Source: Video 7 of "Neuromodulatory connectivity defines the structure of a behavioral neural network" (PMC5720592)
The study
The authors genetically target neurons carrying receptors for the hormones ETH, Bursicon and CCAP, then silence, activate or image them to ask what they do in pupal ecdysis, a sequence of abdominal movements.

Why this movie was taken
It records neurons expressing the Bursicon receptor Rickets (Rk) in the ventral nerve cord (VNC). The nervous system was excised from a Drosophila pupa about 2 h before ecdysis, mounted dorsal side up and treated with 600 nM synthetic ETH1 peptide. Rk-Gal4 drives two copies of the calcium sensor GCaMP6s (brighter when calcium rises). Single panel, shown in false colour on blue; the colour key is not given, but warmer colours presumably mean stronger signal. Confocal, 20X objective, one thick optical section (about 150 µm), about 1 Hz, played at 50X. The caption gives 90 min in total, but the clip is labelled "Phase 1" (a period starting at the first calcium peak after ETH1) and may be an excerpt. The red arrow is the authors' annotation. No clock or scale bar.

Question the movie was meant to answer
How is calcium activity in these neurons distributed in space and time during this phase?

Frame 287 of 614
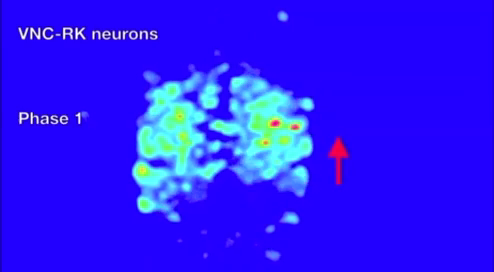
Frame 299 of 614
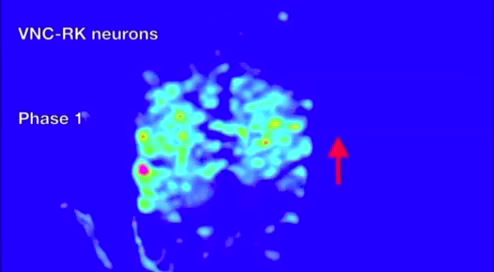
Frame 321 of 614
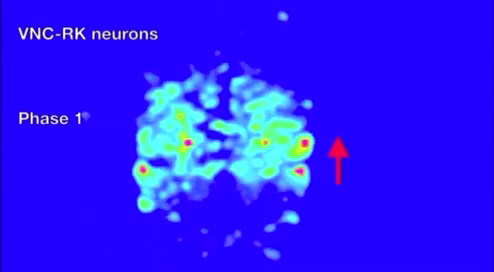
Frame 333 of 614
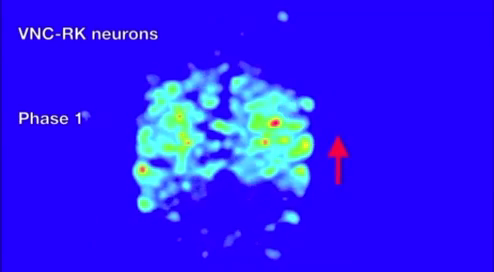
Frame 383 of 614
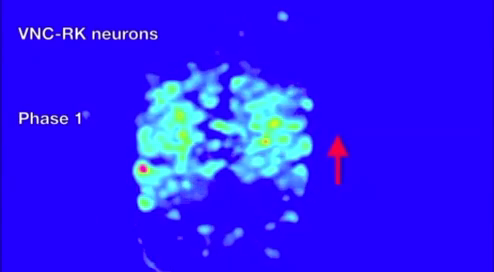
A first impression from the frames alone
Peripheral output on one side follows the opposite forward spot at a short lag, first skipping beats and later on every beat. Seen: the central spot flares at about 239, 287, 333, 377, 423, 471, 521 and 571. First-side processes appear shortly after many of these, being visible at 298, 383, 438, 483, 535 and 585 (within about 6-15 frames of the flare). They are not visible in the sampled frames after 239 (245, 263) or 333 (350, 368), although the rear cluster rebounds modestly near 350. Inference: the seemingly irregular first-side bursts may belong to the same 44-50 frame clock with missed beats, passing to one output burst per beat from about 377. The end of the opposite forward phase would then gate the restart at the first side's rear. The notes treat the rear cluster's timing separately from the beat.

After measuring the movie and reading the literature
One side's bursts follow the other, skipping beats
In one isolated fly pupal nervous system given an ecdysis hormone, bursts in thin fibres on one side followed 6 of 8 flares on the other side after a nearly constant delay, missing two early beats; this shows steady timing between the sides, but not that one side drives the other.

What drives the left side was not tested: nothing was perturbed and only one preparation could be followed. What can be seen is timing.

During ecdysis the pupa moves its two sides in turn. In this isolated nerve cord a right-hand forward spot flares every 42-50 frames. A thin fibre on the left has a major burst after 6 of 8 flares, 8-12 frames later. Two early beats are missed. The one at 237 leaves no trace; the one at 333 leaves a tiny fibre blip and a partial rise in the left rear cluster. From 375 the inner fibre answers 5 of 5 flares and the outer fibre 4 of 5.

The pattern is less clean than the first reader wrote. Three small fibre events fall near the opposite phase, and two bursts come before the first strong flare. With all ten fibre events the locking falls from 0.99 to about 0.4, though it still exceeds most shuffles (p=0.023). The false-colour floor may hide weak bursts.

Gating by the right spot is not supported. Flare size does not predict the burst. The end of the right burst predicts the left start no better than its beginning, and burst duration does not predict lag in Video 5 (r=-0.16, n=14). An earlier value of mine, 0.53, counted one burst twice. The delay from left to the next right flare is equally steady, so timing cannot say which side leads.

Video 5 appears to show the same preparation in Phase 2. There 14 of 16 right bursts are matched, at a longer lag of about 24 frames. That relation was found after a first choice of regions showed none. Phase 3 shows no tight relation.

Alternation becoming regular is my preferred reading, but a shared clock with a left side that sometimes stays below threshold is nearly as likely. Opposition between the whole halves is not significant.

The source paper already says Phase 1 resembles alternating lateral waves and cites this movie, while its bulk traces look poorly correlated. Neither its text nor Figures 3 to 6 plots this delay or the missed beats. It reports no Rk motor neurons to muscle, so the fibres should not be called motor output. What remains new is a small timing detail of a known alternation. Raw traces from several preparations, with the spot silenced, would settle it: under gating the fibre loses its beat, under a shared clock it keeps it.

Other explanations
1. Common clock with fixed offsets and a thresholded left side (about 35%). For: regular right beat (42-50 frames), the 88-frame left interval is about two beats, partial rise on 1 of 2 skipped beats (333), equally steady lags in both directions. Against: the other skipped beat (237) is empty, 173 to 203 is only 30 frames, and the lag changes in Video 5. Not excluded.

2. The right forward spot, or the end of its burst, gates the left restart (about 10%). For: 8-12 frame lag on 6 of 8 beats. Against: flare size has no predictive value, burst end predicts no better than onset, bursts at 173 and 203, and an equally steady reverse delay. Needs silencing of the spot; cannot be run.

3. Chance alignment (about 5%). Shuffle p=0.003 for six selected events and 0.023 for all ten.

4. Display or motion artefact (about 5%). Against: stable thresholds, little drift, left rear cluster changes with the fibre. Whether the skipped beats are truly silent cannot be told from the display.

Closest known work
Nearest: PMC5720592 (source, opened): same movie. Alternating Phase 1 waves are stated and Phase 2 antiphase is measured. New here: the fibre-to-spot delay, the two skipped beats, and 5 of 5 answered beats afterwards.

PMC8331185 (opened, passages): muscle imaging in whole pupae; alternating rolling contractions in P1 persist, and order increases after random P0 activity. Different tissue; no skipped-beat coupling in the passages read.

PMC8716061 (opened, passages): isolated CNS after ETH; left and right motoneurons oppose each other during ecdysis; pre-ecdysis peristalsis was not reliably quantified.

Abstracts only: PMC4637366, PMC9018013, larval isolated-CNS waves and asymmetric activity; PMC3542422, PMC8136415, reciprocal inhibition in alternation.

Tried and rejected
Release at the end of the opposite burst: rejected as shown. The r=0.53 in a check came from one left burst (357) matched to two right bursts; with unique matching r=-0.16, or 0.00 without the pair at 355. In the main movie the six answered beats give r=0.53, p=0.28, but the automatic matching of a check, which includes skipped beats, gives -0.60.

Spot size as predictor: not supported.

Growing antiphase of the halves: only the loss of the early positive correlation (0.54) is clear; the negative values do not pass a shift test.

Direction from timing: reverse delays are equally steady.

First Video 5 phase test, inner fibre against central spot: R=0.03; the later outer-fibre and lateral-spot test is supportive only.

Frame-to-second scale was not fixed.

